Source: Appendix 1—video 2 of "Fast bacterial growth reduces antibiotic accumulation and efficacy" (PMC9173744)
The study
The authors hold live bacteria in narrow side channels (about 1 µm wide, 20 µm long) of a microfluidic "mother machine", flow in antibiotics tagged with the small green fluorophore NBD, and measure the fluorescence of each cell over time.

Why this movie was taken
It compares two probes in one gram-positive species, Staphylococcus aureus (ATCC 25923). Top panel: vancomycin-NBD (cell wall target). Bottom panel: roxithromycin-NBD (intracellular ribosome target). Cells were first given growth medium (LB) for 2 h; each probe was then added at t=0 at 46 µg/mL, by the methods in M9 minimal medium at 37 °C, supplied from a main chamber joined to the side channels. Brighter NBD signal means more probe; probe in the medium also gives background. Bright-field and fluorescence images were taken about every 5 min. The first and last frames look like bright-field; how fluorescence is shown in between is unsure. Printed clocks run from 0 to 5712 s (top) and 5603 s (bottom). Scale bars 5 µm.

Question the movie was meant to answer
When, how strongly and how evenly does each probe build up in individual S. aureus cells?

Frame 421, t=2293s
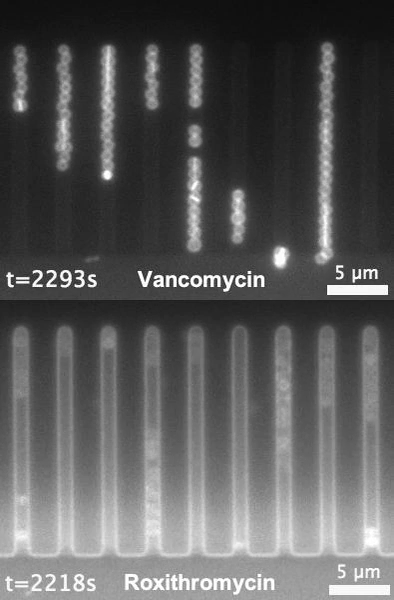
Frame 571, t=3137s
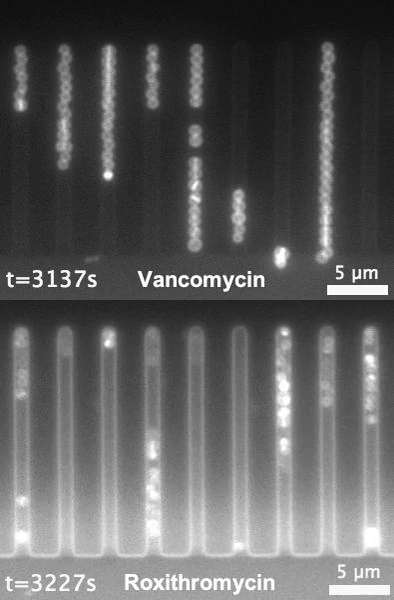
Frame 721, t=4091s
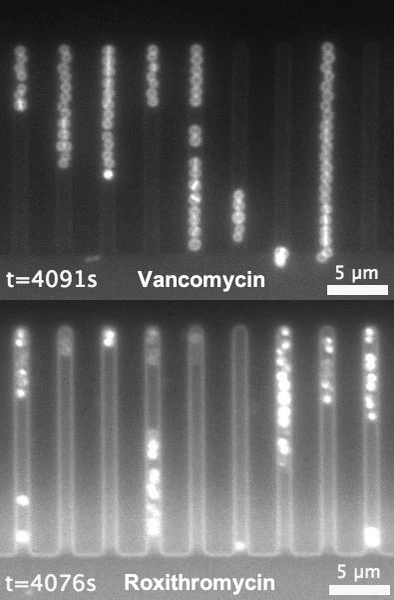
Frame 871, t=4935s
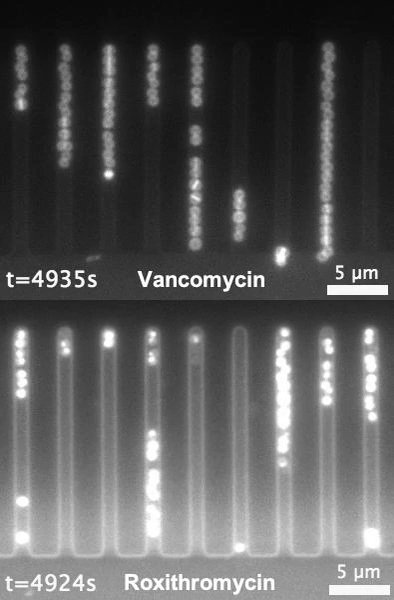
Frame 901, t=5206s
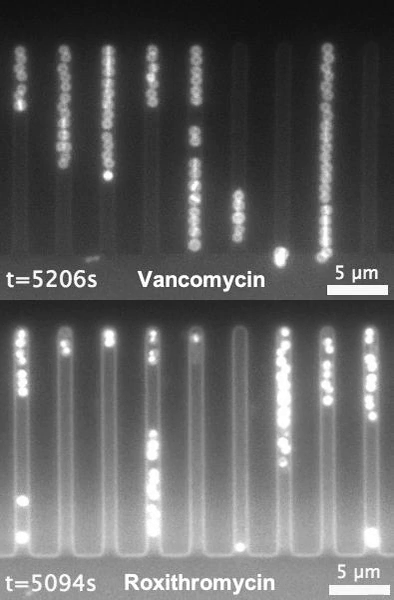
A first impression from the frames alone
A loading cell passes through a rim-like stage with an off-centre bright cap before it fills, and one cell stays in that stage for many minutes. Seen: around 2218-2575 s the first coccus to stand out looks like a ring with one brighter side, then becomes solid by about 2901 s. From about 4076 to 5264 s the outermost coccus of the same file looks like a dim ring with a small off-centre spot, and it fills only by about 5433-5603 s. The same sequence in two cells at different times argues against a single focus accident. Inference: probe may first occupy the envelope, with the membrane as a holding stage, and then enter the cytoplasm after a separate rate-limiting event. The cap could mark a septum, a local membrane domain or a local leak. The cells are near the resolution limit, so defocus rings are a serious alternative.

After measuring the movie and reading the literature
Bacteria light up lopsidedly; filling step is clipping
In one recording, some Staphylococcus cells taking up a glowing antibiotic brighten more on one side first, but no ring stage stands clearly above noise, and the apparent moment of filling can come from the picture reaching maximum white.

A drug that acts inside a bacterium must cross the envelope first. The first reader thought two Staphylococcus cells showed this as a ring with a bright cap, which later filled. The tests that would settle it, a membrane dye, a z-stack and an impermeant dye, cannot be run on this movie, and the only other movie reuses the same recording.

The ring does not stand up well. Cell A looks ringed at 2218-2575 s, but the same search in cell-free lumen scores almost as high; A passes the lumen maximum narrowly in two exposures, 2575 and 2731 s. Cell B never does. So 0 of 2 named cells show a clear ring. In A's favour, its centre does catch up with its rim by 2901 s.

The cap does stand. Both named cells have it, and in B it points the same way in 13 of 13 exposures from 3397 to 5433 s. Over the field, 16 of 36 cells kept an off-centre peak for at least three exposures. Simulated evenly loaded cells gave 2-8 of 39, and empty lumen 4 of 44. There is an excess, but several of the 16 are expected by chance, and a looser count was no better than weak.

The filling step is mostly a display effect. In B the middle of the cell climbs without a jump until it meets the white ceiling that the cap reached earlier. In the 16 capped cells the opposite side rises too, and the one-sidedness held or grew in 14 until clipping, so spreading from the cap was not seen. A scaled, clipped copy of B at 4415 s fits later images with R2 0.91-0.96, but this is weak evidence, because a symmetric disc alone reaches 0.86-0.90. The copy also underpredicts the final bright area, 34 against 46 pixels, B's cap-to-middle ratio falls early from about 1.7 to 1.4, and A fits poorly when scaled from 2404 s. Some evening-out, and a brief rim in A, remain possible.

Focus is only partly excluded: walls look steady, except for a dimming at 2731-2901 s.

The source paper gives one fluorescence value per cell; the inset of Figure 1 supplement 8 shows spotty cocci without comment. PMC8341779 places this probe family inside S. aureus. What is left is a lopsided early signal in some cells of one recording, cause unknown.

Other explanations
(1) Membrane holding stage, then a separate entry event: about 10%. For: A's centre catches up with its rim; A's ring narrowly exceeds the null in 2 exposures. Against: B has no ring and no jump. The deciding tests (membrane dye, impermeant dye, z-stack) cannot be run.
(2) Noise or compression makes the rings: about 50% for A, 90% for B.
(3) Noise and bright neighbours make the caps: likely for some, since controls give 2-8 of 39 and 4 of 44; unlikely for all 16 of 36, or for B over 13 exposures. The simulation is a simple model with assumed blur and noise.
(4) Defocus: about 15%. Background dims at 2731-2901 s; channel walls are otherwise steady.
(5) Cap as septum, membrane patch, two unresolved daughters or inclusion: not distinguishable.

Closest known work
Nearest: PMC8341779 (opened by passages). Same: roxithromycin-NBD, S. aureus, single-cell uptake in microfluidics with varied speed and extent; end location intracellular (87-89% of post-lysis signal in intracellular fluid, ATCC 25923; confocal with FM4-64FX for the DMACA version). Differs: passages read give no one-sided early stage. Left as new: only the early one-sided signal, in one recording.
PMC5826919 (opened): punctate and septal membrane proteins in S. aureus, a possible basis for patches, no drug uptake.
PMC9731378 (opened): an NBD-labelled disinfectant stains the E. coli envelope; no two-step uptake in S. aureus in passages read.

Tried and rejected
First rim test with a guessed centre, replaced by searched tests with nulls. Gaussian spot widths were unstable. Raw peak list was replaced by the counted test with controls. The scaling fit was demoted after the disc control. The looser 2-exposure cap count (21 of 36) was dropped because lumen gave 14 of 44. Vancomycin rings (31) show only that rings are resolvable.

